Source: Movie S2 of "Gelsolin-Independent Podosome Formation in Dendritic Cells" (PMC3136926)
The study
Podosomes are actin-rich adhesion structures on the ventral cell surface that can degrade extracellular matrix. The authors compare dendritic cells grown from the bone marrow of wild-type mice and of mice lacking gelsolin, an actin-severing and capping protein, and test what gelsolin does in podosome formation, dynamics and function.

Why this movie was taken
It is the wild-type (C57BL/6) half of the live-imaging comparison; a companion movie shows gelsolin-deficient cells. Cells were transduced with a retrovirus coding for GFP-actin (shown in grey; brighter means more GFP-actin) and seeded in glass-bottom dishes; no stimulus is mentioned for this imaging. The movie is a 2 x 2 montage of four separate time-lapse sequences. Frames are 10 s apart for 15 min; the printed number is time in seconds (0 to 900). No scale is given. The genotype comes from the caption; it is not labelled in the frames.

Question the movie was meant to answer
In wild-type dendritic cells, how do podosomes behave over 15 minutes, individually and as a population within the cell?

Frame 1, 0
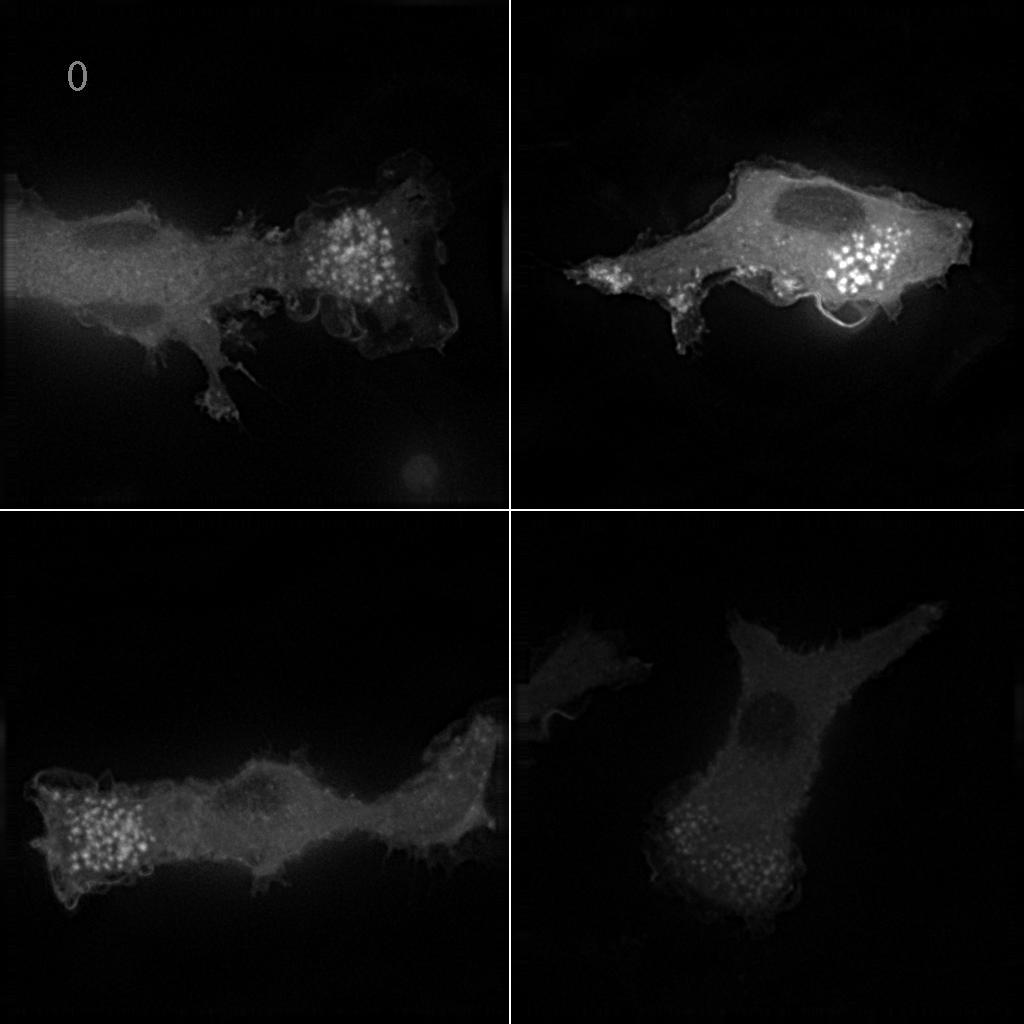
Each of these wild-type dendritic cells has gathered its podosomes into one main district instead of spreading them over its underside. In each of the four sequences, tens of separate GFP-actin dots crowd toward one end of an elongated cell. In three of them the dots lie just behind a thin, ruffled lamella, probably the leading end, though a still frame cannot show direction. In the fourth, larger and brighter dots sit beside the nucleus, which stands out because it contains little GFP-actin. The faintest cell splits its dots into two neighbouring groups, and another has a few weak dots at its far end. The irregular bright patches in tails and side processes could be ruffles or folded membrane rather than podosomes.

Each dot is a podosome's actin core. From other work, WASP and Arp2/3 build the core's branched filaments, an unlabelled ring of integrins and adaptors such as vinculin and talin surrounds it, and proteases delivered there can digest matrix. Constant polymerization is balanced by severing and disassembly, so a core typically lasts only minutes. Gelsolin, which severs and caps filaments, could affect that balance. This movie sets the normal baseline: how long cores last, and whether the cluster persists or relocates as its members are replaced.

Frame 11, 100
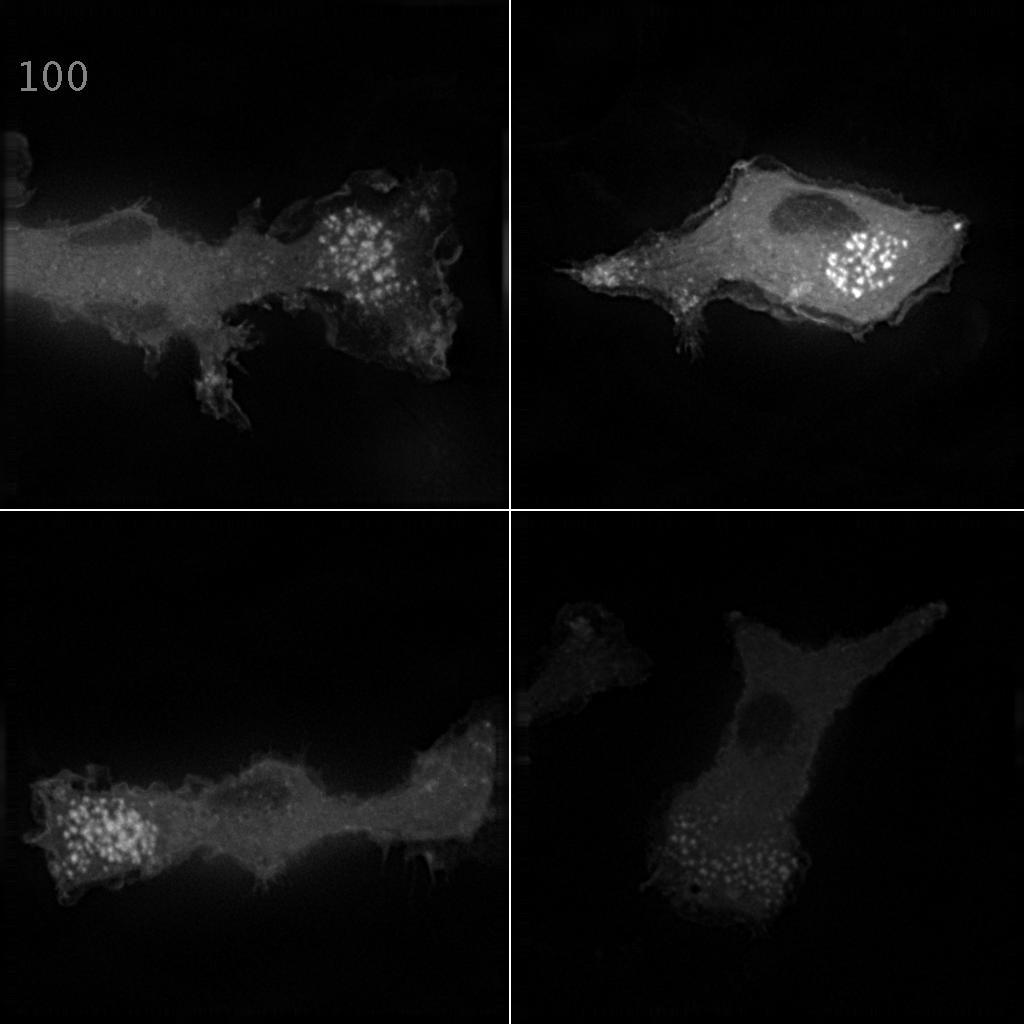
The cells remodel their edges within tens of seconds while holding their podosome clusters almost in place, so protrusive and adhesive actin are running on different clocks. In the cell with the largest cores, a curled ruffle beside the cluster gives way within about 20 s to a thin sheet, which folds again and then settles into a smoother, fuller margin. Arp2/3-driven polymerization probably powers this.

The district is steadier than its members. In the same cell some prominent cores can be followed from 0 to 100 s, but others shrink away and a short row of small new cores appears at the cluster's margin from about 50 s. The fine pattern of cores is well under half preserved by 100 s in all four cells, even after allowing for drift of the whole cluster. Even lasting cores probably exchange their actin: in other mouse dendritic cells, bleached GFP-actin in podosomes half-recovers in 20-40 s (PMC3609734).

In the cell with the broad lamella, the lower front widens and gains a diffuse actin patch from about 50 s, while its cores look more loosely spaced. In the faintest cell, the smaller group thins and the larger one stands out more clearly, suggesting local loss and growth. No cluster has clearly relocated.

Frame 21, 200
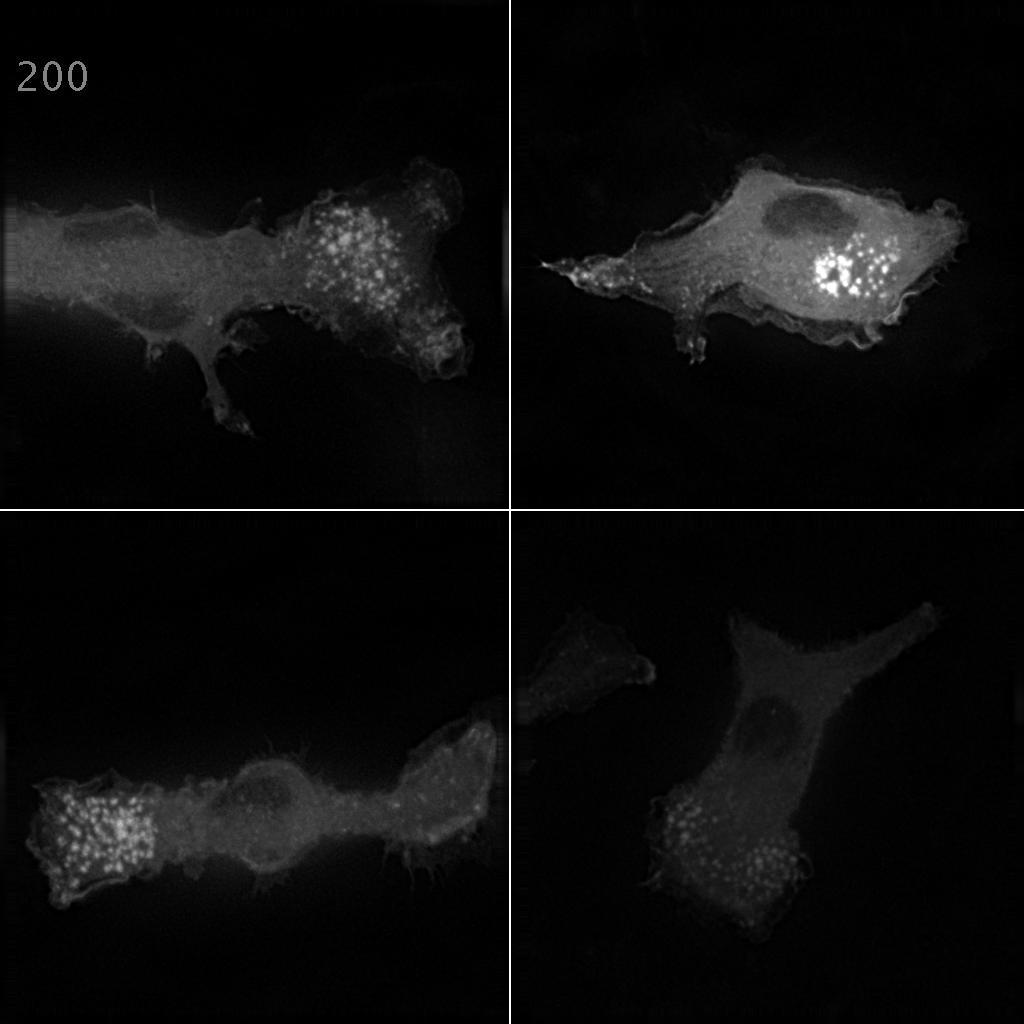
The podosome populations are now being remodelled from within while staying in the same districts. In the cell beside whose nucleus the largest cores sit, those on the tail-facing side brighten and crowd together from about 150 s, and from about 160 s they close into a compact ring around a small core-free centre. Those on the opposite side become smaller and more scattered. Growth around the centre with loss inside it would make such a ring; outward-travelling actin waves are known in dendritic-cell podosome clusters (PMC10202956). The brightest cores saturate, so whether neighbours in the ring fuse cannot be judged. Opposite trends within one cluster point to local control of assembly and disassembly rather than a cell-wide switch, and argue against focus drift alone.

The faintest cell's smaller group brightens and becomes distinct again as cores between the two groups fade, so its earlier thinning was not lasting loss. In the broad-lamella cell, the cluster spreads over a larger area of finer dots while the front hollows between two actin-rich corners. Edges still change faster: the large-core cell extends a smooth sheet by about 170 s, which is ruffled by 200 s.

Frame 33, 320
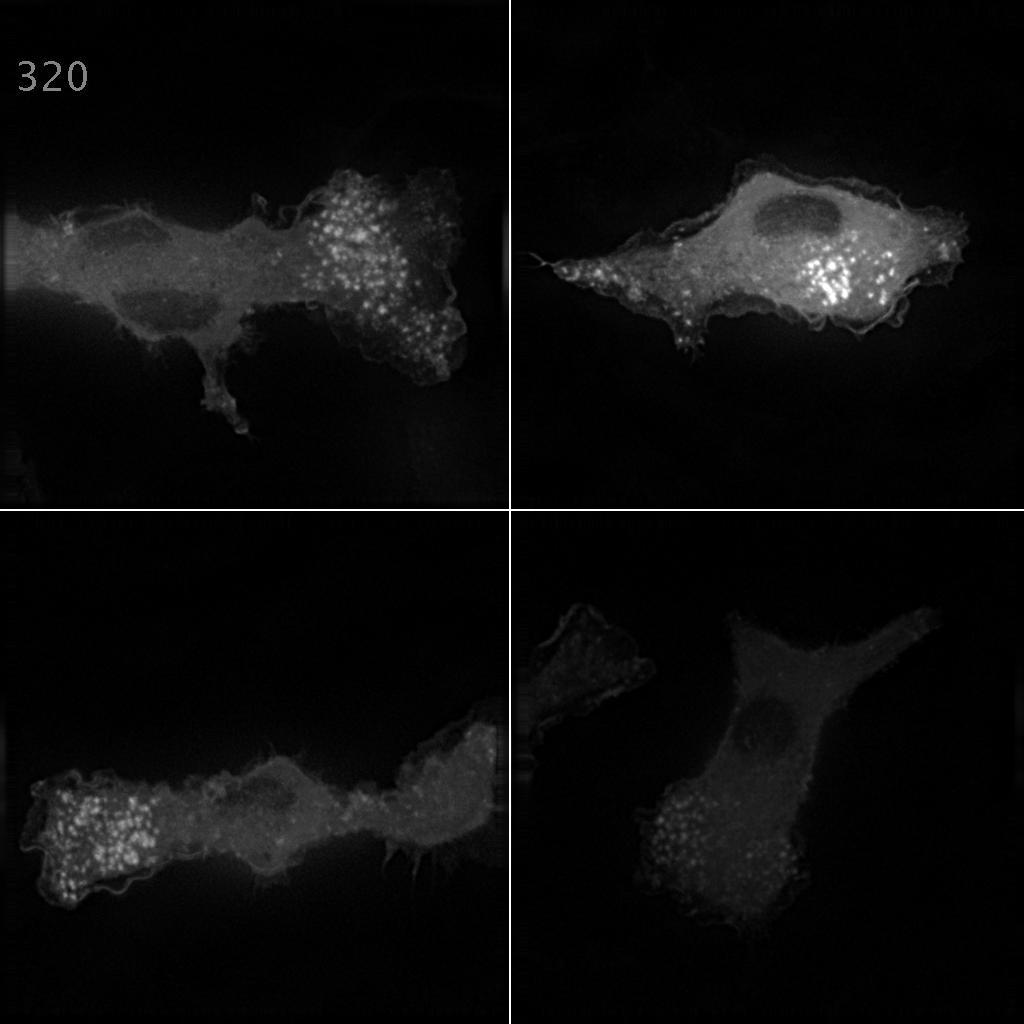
The podosome populations are now expanding into new territory while their main districts persist. In the broad-lamella cell, the front fills in between its corners by about 240 s. Distinct cores then extend into the lower corner, where 200 s showed mostly diffuse, ruffled actin. Protrusion probably provides fresh ventral membrane on which integrins and WASP-Arp2/3 can nucleate cores, so the cluster follows the edge by local assembly, although some sliding of existing cores is possible. The dense-cluster cell does the same on a smaller scale: its main district holds while a few cores appear in its lower front corner by about 300-320 s.

In the large-core cell, the compact ring holds at one spot until about 300 s, then loosens, and by 320 s resolves into smaller, separate cores. Crowding therefore explains the earlier packing better than lasting fusion, though fission remains possible. Small round dots also become clearer in its tail and side process, probably new podosomes, so its adhesion is no longer confined to the district beside the nucleus.

The faintest cell shifts its weight between groups: the initially larger group dims while the initially smaller one brightens until about 260 s and becomes dominant. Opposite changes in one cell rule out bleaching or a uniform focus change as the whole cause and point to redistribution of assembly.

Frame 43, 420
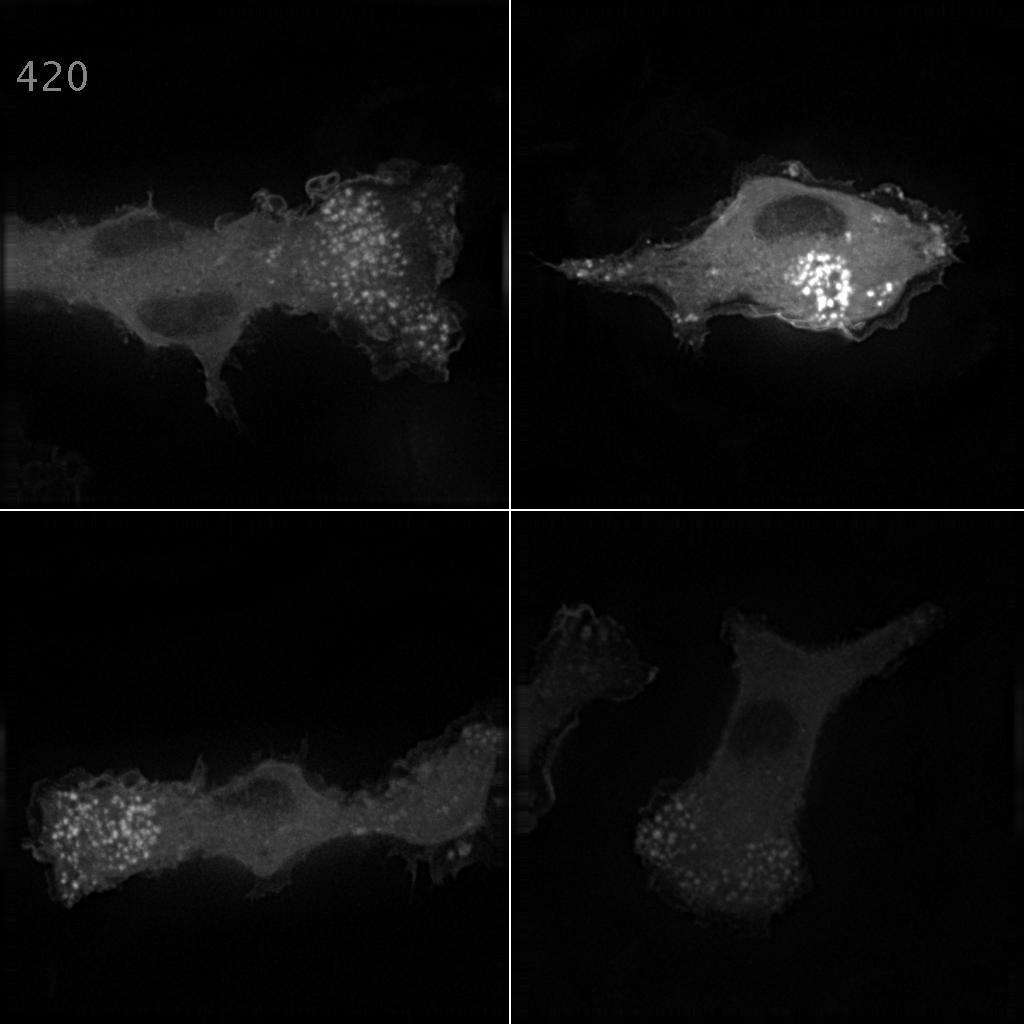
The large-core cell is rebuilding a ring in its main podosome population. From about 340 s its cores brighten and arrange around a centre that still holds one or two cores, and by 400-420 s they surround a small core-poor gap again, close to where the earlier compact ring lay. Assembly around the rim combined with loss inside would produce this, though cores could also be pushed or pulled outward; their crowding prevents tracking. Return to the same place suggests that local assembly and loss recur there. Podosome rosettes are known from other cells, but this one is incomplete.

Meanwhile, many of the same cell's outlying cores fade: those in the tail and side process become sparser, while a few on the far side of the cluster stay bright. Its wider adhesion was therefore short-lived, probably because outlying cores disassemble sooner or actin is recruited locally to the main group.

The faintest cell's dimmed group regains contrast by 420 s while the other stays bright, so that dimming was reversible loss rather than bleaching. The broad-lamella cell keeps its cores in the lower corner while its thin side process shortens.

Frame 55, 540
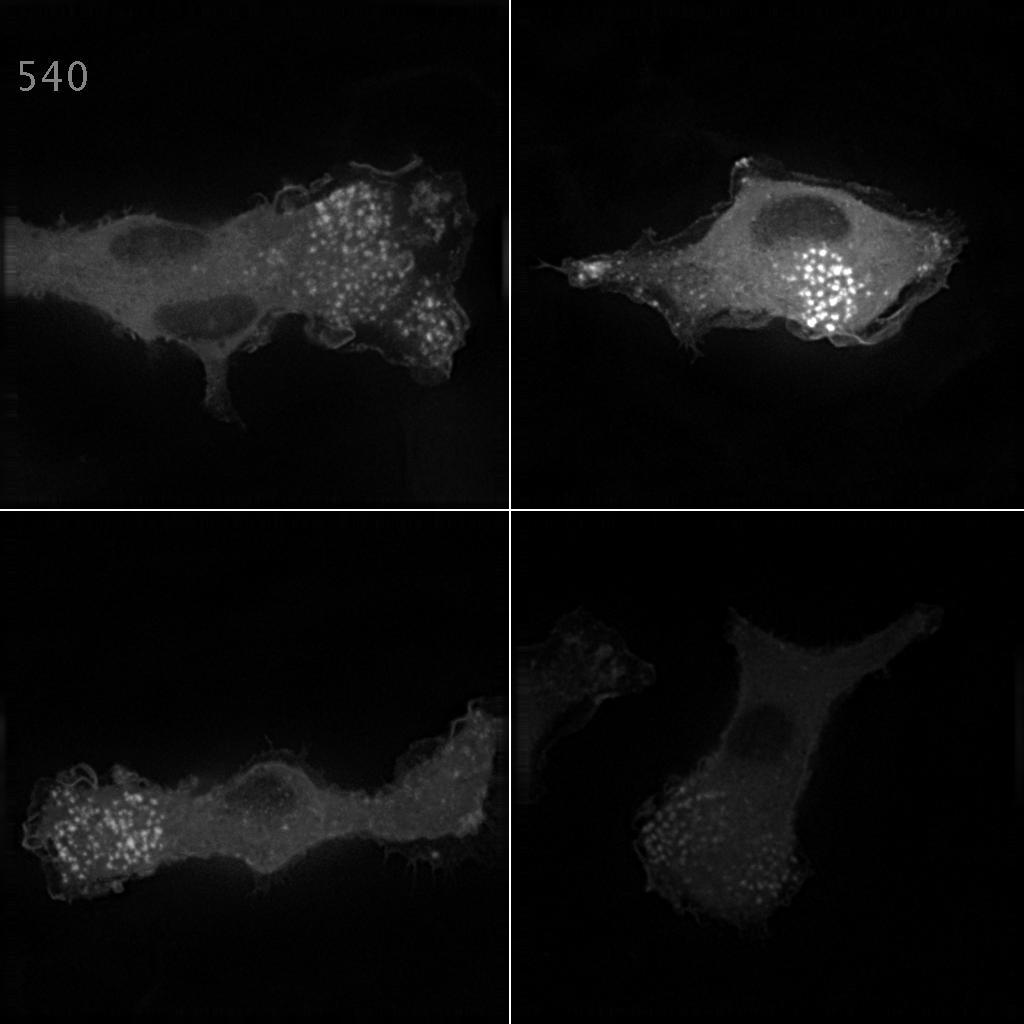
The large-core cell has filled its ring: cores occupy the sparse centre by about 480 s, and by 540 s they form an evenly spaced cluster. This ends a ring that opened, filled and reopened around nearly one site since about 160 s, each open phase lasting about one to two minutes, so it is a recurrent arrangement rather than a stable superstructure. New assembly in the gap, or inward spreading of rim cores, would both fill it. The regular spacing probably reflects the adhesive rings and actin cables known to separate and link neighbouring podosomes. The bright satellites beside the cluster fade meanwhile, after the clearest of them could be followed for about two minutes, continuing the loss of outlying cores; tail-tip actin merely fluctuates.

The broad-lamella cell splits its population. Cores connecting the main group to the lower corner thin out, leaving a core-poor lamella between them, while the corner group stays bright. Both nuclei shift toward this end, supporting its identity as the front. The corner may thus be a forward adhesion site, although its cores have not replaced the main group.

The other two cells keep their clusters, showing that local turnover can leave a district intact.

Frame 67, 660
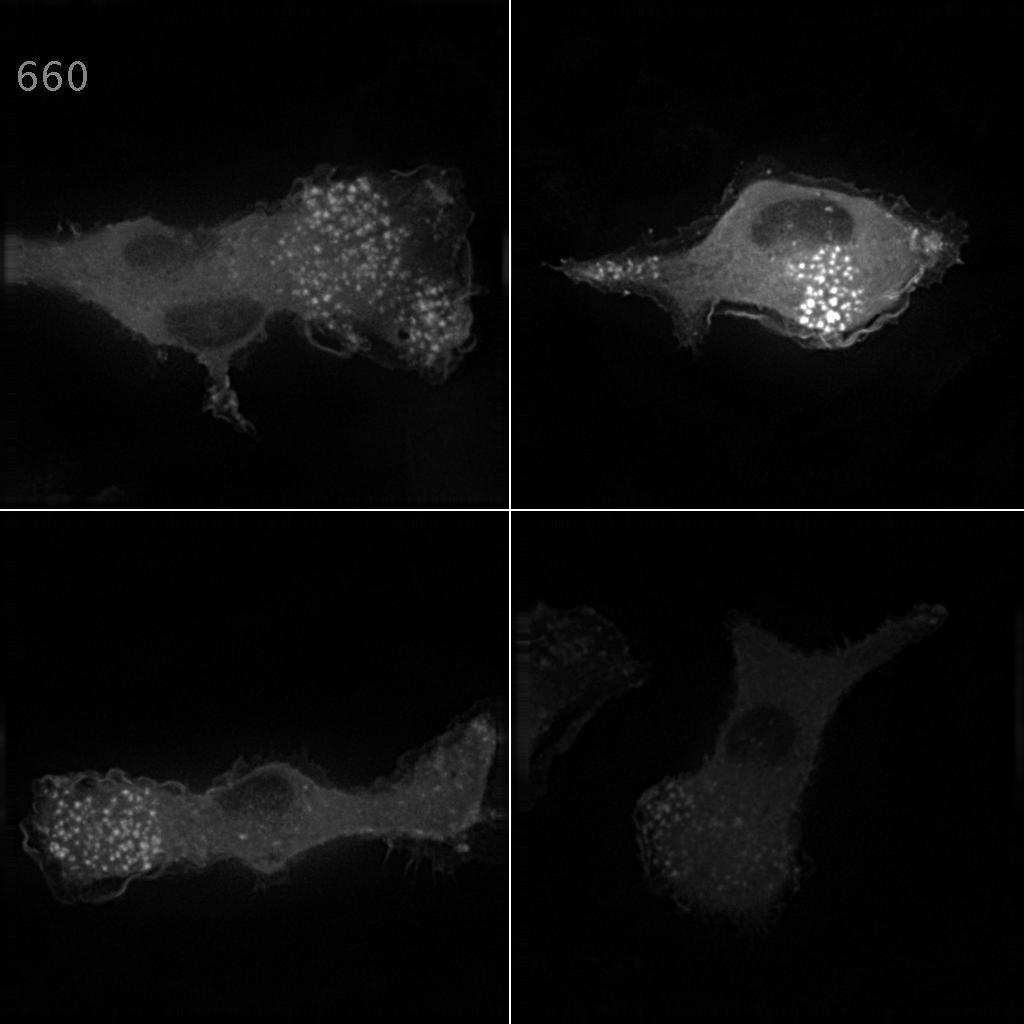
The cells are rebuilding podosome fields that had recently thinned, so local loss is reversible here too. In the broad-lamella cell, the corner group broadens and cores reappear in the gap that separated it from the main group, already by about 560 s, so the split was brief. Both nuclei edge further forward, while diffuse actin at the opposite front corner fades. Fresh nucleation in the gap would explain the reconnection, though spreading of existing cores could contribute. Beside the corner group, ruffled actin closes into a ring at about 580 s, loses its bright coat within 10-20 s and leaves a round compartment without GFP-actin. This is probably a macropinosome forming from a closing cup, so the front takes up fluid while it holds its adhesions.

The large-core cell loses its even spacing: from about 620 s, cores toward the free margin become larger and partly merge, while those nearer the nucleus become finer. This repeats the earlier shift between spacing and crowding. Its tail-tip actin alternates between clumps and discrete dots and shows a line of dots, probably podosomes, by 660 s, so outlying adhesion is not simply disappearing.

The faintest cell's cores weaken again, mostly away from its upper flank, where they stay bright; focus alone would not spare one side. The remaining cell keeps its cluster in place.

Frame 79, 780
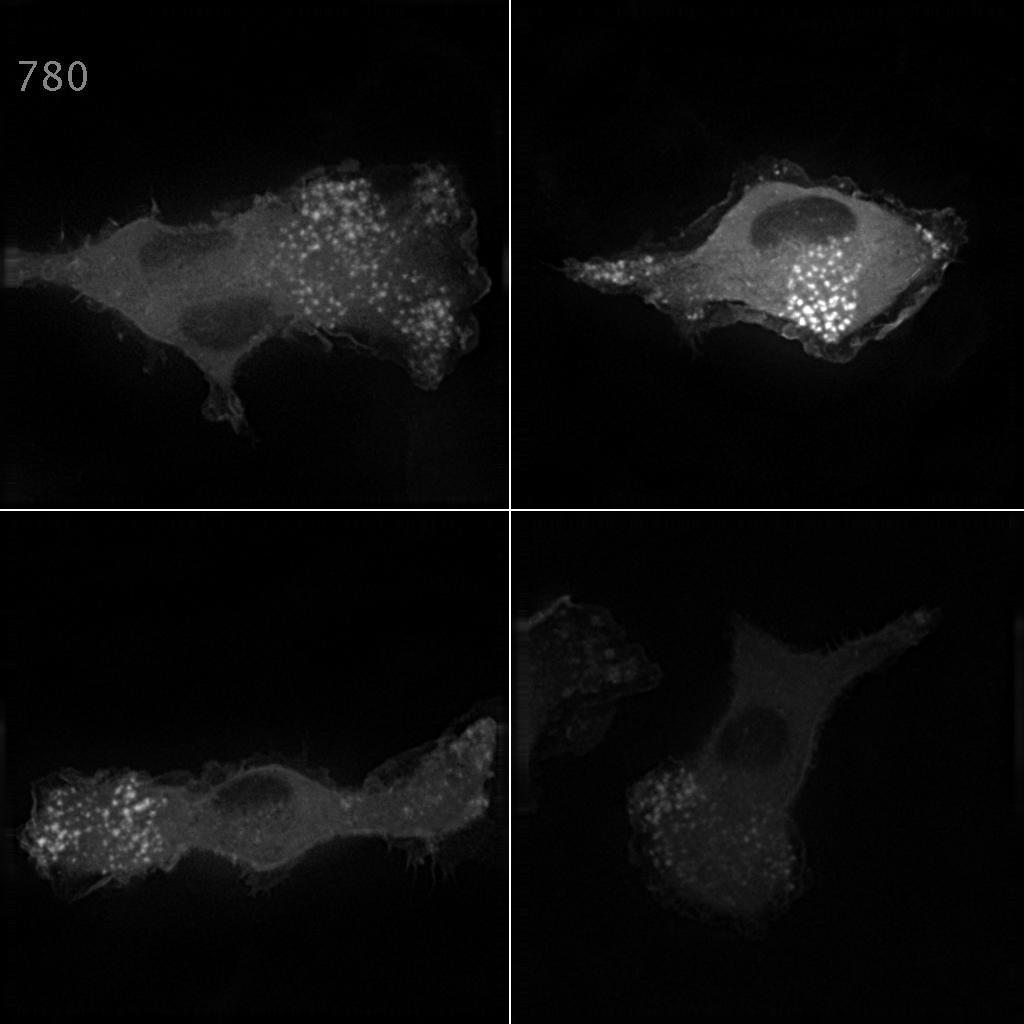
The cells are now seeding podosomes at new sites along their fronts while their older fields open up. In the broad-lamella cell, the upper front corner gains small, distinct cores from about 740 s, where actin had been mostly diffuse. It now has two forward groups flanking a core-poor lamella, while its main group looks sparser. Local nucleation on fresh ventral membrane again fits best; nothing visibly slides across from the main group. The compartment that closed beside the lower corner moves toward the main group from about 700 s, shrinks and is gone from view by 770 s, as expected of a maturing macropinosome.

The cell whose cluster had seemed most stable now divides it. A single spot inside the cluster flares to saturation at 670-680 s, several times larger than a core, and a core-poor patch is clear beside it by 690-700 s. The patch widens across the middle by about 760 s, leaving one group that brightens at the edge and one behind. The flare could be a burst of actin assembly or a bright particle settling on the cell, and its link to the gap is unproven; cores nearby had begun to thin slightly earlier. Stable districts can therefore reorganize within a minute or two.

The large-core cell resolves its merged cores into smaller ones again, while cores at both ends brighten. The faintest cell brightens its upper flank.

